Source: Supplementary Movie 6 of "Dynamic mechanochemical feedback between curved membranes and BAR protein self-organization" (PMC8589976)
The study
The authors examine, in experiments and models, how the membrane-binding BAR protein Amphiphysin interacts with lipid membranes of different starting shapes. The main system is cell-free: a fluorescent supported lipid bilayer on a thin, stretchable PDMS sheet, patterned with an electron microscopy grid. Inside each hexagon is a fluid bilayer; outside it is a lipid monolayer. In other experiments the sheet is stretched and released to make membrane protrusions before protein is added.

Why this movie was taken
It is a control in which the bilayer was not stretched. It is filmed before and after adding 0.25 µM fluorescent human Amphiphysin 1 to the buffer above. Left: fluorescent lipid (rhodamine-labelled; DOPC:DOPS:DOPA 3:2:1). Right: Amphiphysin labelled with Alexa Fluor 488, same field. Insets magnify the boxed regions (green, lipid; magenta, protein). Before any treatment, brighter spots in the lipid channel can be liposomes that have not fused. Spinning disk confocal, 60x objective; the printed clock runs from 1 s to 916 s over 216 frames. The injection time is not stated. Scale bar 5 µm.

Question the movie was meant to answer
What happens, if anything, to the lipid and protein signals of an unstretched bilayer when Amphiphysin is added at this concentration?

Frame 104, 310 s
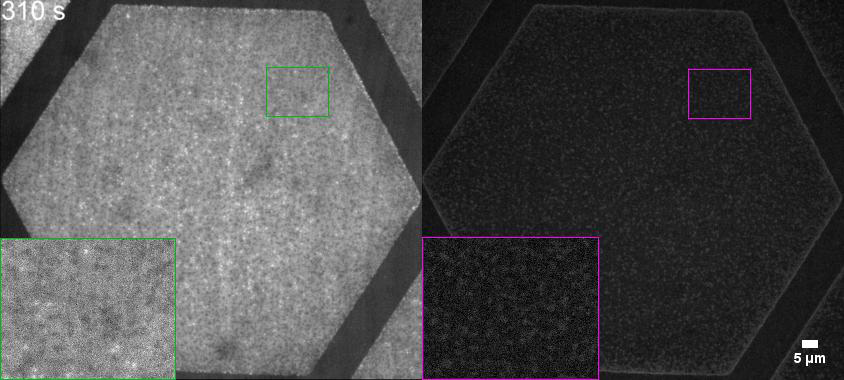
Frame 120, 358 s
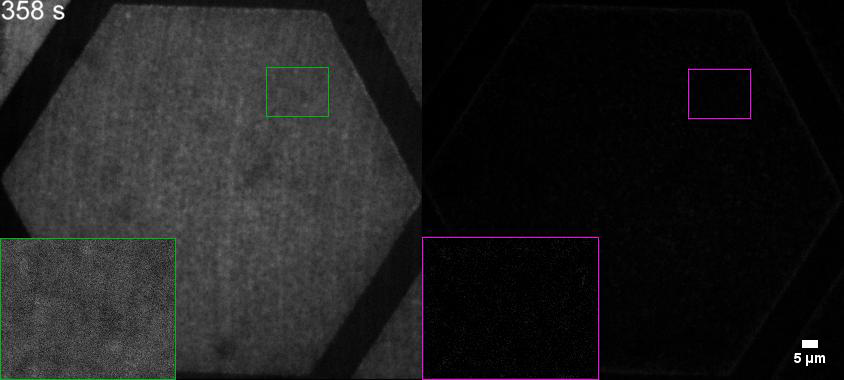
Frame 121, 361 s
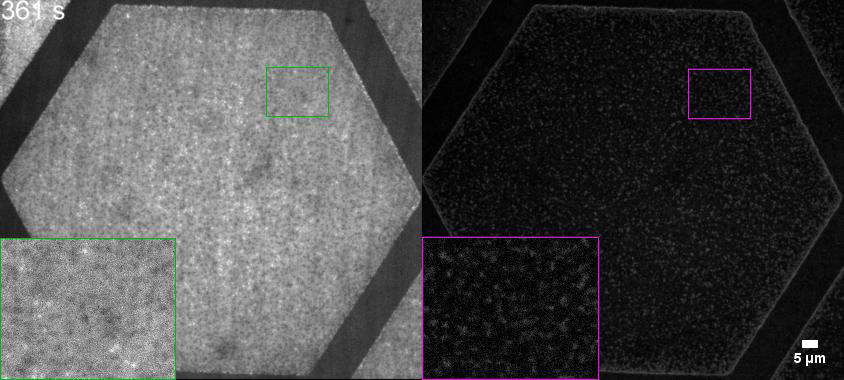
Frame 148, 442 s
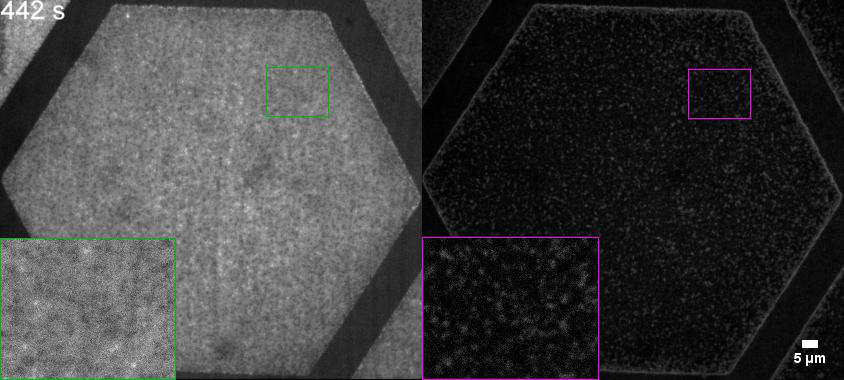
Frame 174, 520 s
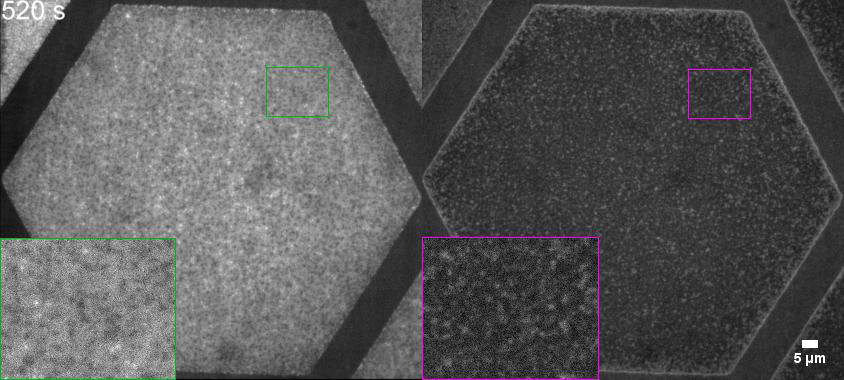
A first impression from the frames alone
Amphiphysin first clusters at fixed lipid-dim spots that existed before injection, not at liposome-like spots. A curvature-sensing N-BAR protein would be expected to prefer ready-made curved liposomes. Instead, the first resolved puncta (310 to 361 s) fall preferentially on fine dim lipid spots, avoid the bright ones and hold their places for minutes. This is the spatial association recorded in the notes. Inference: small gaps, thin places or poorly packed lipid admit the amphipathic helices and act as nucleation sites, so the 'flat' control is not uniform to the protein. Alternatives: rhodamine lipid may quench or accept energy from Alexa 488, so protein looks brighter where lipid is sparse; a small offset in focus or registration between channels; support roughness.

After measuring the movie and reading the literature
Protein first collects where lipid looks faint
In one movie of an unstretched artificial membrane, the membrane-bending protein Amphiphysin first gathered at fixed spots that were already faint in the lipid image, these spots then became fainter, and by the end the protein was brightest at lipid-bright, liposome-like spots.

What speaks against generality comes first: this is one field in one movie. Neither of two other two-channel Amphiphysin movies shows it. Movie 14, at the same concentration, is near zero early, and Movie 9 is positive. Both were stretched, which is said to absorb liposomes, and no second unstretched two-channel movie exists. An apparent weak repeat in Movie 14 proved to be the drawn box outline.

Within the main movie the observation is strong. Amphiphysin seeks curved membrane, so liposomes lying on the bilayer might be expected to catch it first. Instead, 288 of 289 lipid-dim spots carried above-average protein early, and 261 of 277 lipid-bright spots carried less than average. The fine textures anticorrelate at about -0.6 after removal of a constant 1.5-pixel offset, against 0.03 for shifted images. The puncta stay in place for minutes. While unbound protein filled the field, the lipid pattern was absent from the protein channel, so a fixed shadow is not the cause.

The preference is temporary. The correlation weakens smoothly until 544 s and is positive when filming resumes at 850 s; 222 of 277 bright spots were already above average in frames 166-182, and 275 at the end.

The lipid responds too. Its contrast is steady until protein binds, then grows by about a third. At equal starting depth, dim spots lose 1.6 percentage points more lipid signal per standard deviation of early protein, with almost no such effect before binding. Bright spots gain contrast as well, so part of this change is general and refocusing may contribute.

The best explanation is that incomplete, thin or loosely packed spots, or gaps between unfused liposomes, take up protein early and are opened further by it. That they are defects, and that the inserting helix matters, is untested. Dye quenching gives the right sign but not, by itself, the protein-linked lipid loss; it could not be excluded because the display hides the camera zero. Support relief with a focus difference also remains possible.

The authors report only bright and dark spots, read as tearing, above 5 uM. In review they conceded that Amphiphysin may interact with small deformations of flat bilayer. Figures 1 and 3 do not show this control; Supplementary Figure 2e,f was unavailable. Alpha-synuclein was already said to bind supported-bilayer defects at low dose. This is therefore a new case of a known kind; the later switch and the lipid loss are the less expected parts.

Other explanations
(1) Rhodamine quenching of Alexa 488 (FRET), about 12%. For: right sign and timing. Against: lipid varies only about 6% per sd and quenching cannot change protein signal by a larger fraction; the visible protein contrast looks larger, but the black level is unknown and two calibration attempts disagreed, so not excluded. It does not by itself give protein-linked lipid loss, and the same dyes give no negative sign in Movies 9 and 14. (2) Support relief plus channel focus difference or refocusing, about 18%. For: PDMS is rough, focus was adjusted by hand, bright spots gain contrast too, and the pattern is movie-specific. Against: bulk frames show no imprint; fine and mid-scale lipid contrast grow alike (1.04 to 1.34, 0.91 to 1.20); dim spots of equal depth differ by protein. Not excluded. (3) Dim spots are normal bilayer between liposomes that hide or delay binding, about 15%. For: authors attribute heterogeneity largely to vesicles on top; would vanish after stretch, as in Movie 14. Against: protein is graded to the dimmest sites and average lipid is below average in protein. (4) Chance, misregistration or drawn overlays: excluded in the main movie by shifted images, constant offset and box-free regions.

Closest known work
PMC8291482 (opened at passages) is nearest: alpha-synuclein, another helix-inserting protein, on supported bilayers; below 1 nM the images indicate binding to defects, and binding is cooperative. Same: early or low-dose binding at defects of a supported bilayer. What is left as new: an N-BAR protein, a site-by-site lipid comparison, the later switch to bright spots, and protein-linked lipid loss. PMC8589976 (opened, source): concedes interaction with irregularities, reports tearing only above 5 uM. PMC11799418 (opened at passages): endophilin B1 permeabilises charged liposomes, more with lipids that promote packing defects; no spatial map. PMC6219572, PMC9091223, PMC4614383 (search openings only): N-BAR helix depth, curvature kinetics, cooperative tube assembly; no bilayer-site comparison seen there.

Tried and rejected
Movie 14 as a weak repeat: rejected, box-outline artefact. Chance and misregistration. Fixed lipid imprint in the protein channel. Regression to the mean for lipid loss: dim sites chosen on frames 1-15, baseline 23-75; regression, permutation, bootstrap and pre-binding control. Flicker calibration of the protein black level: inconsistent, not used. First test of other movies searched too small an offset; checks still contained box outlines; a check replaces all. Dark-band correlations reflect gradients, dropped. The gap from 544 to 850 s hides the moment of sign reversal.

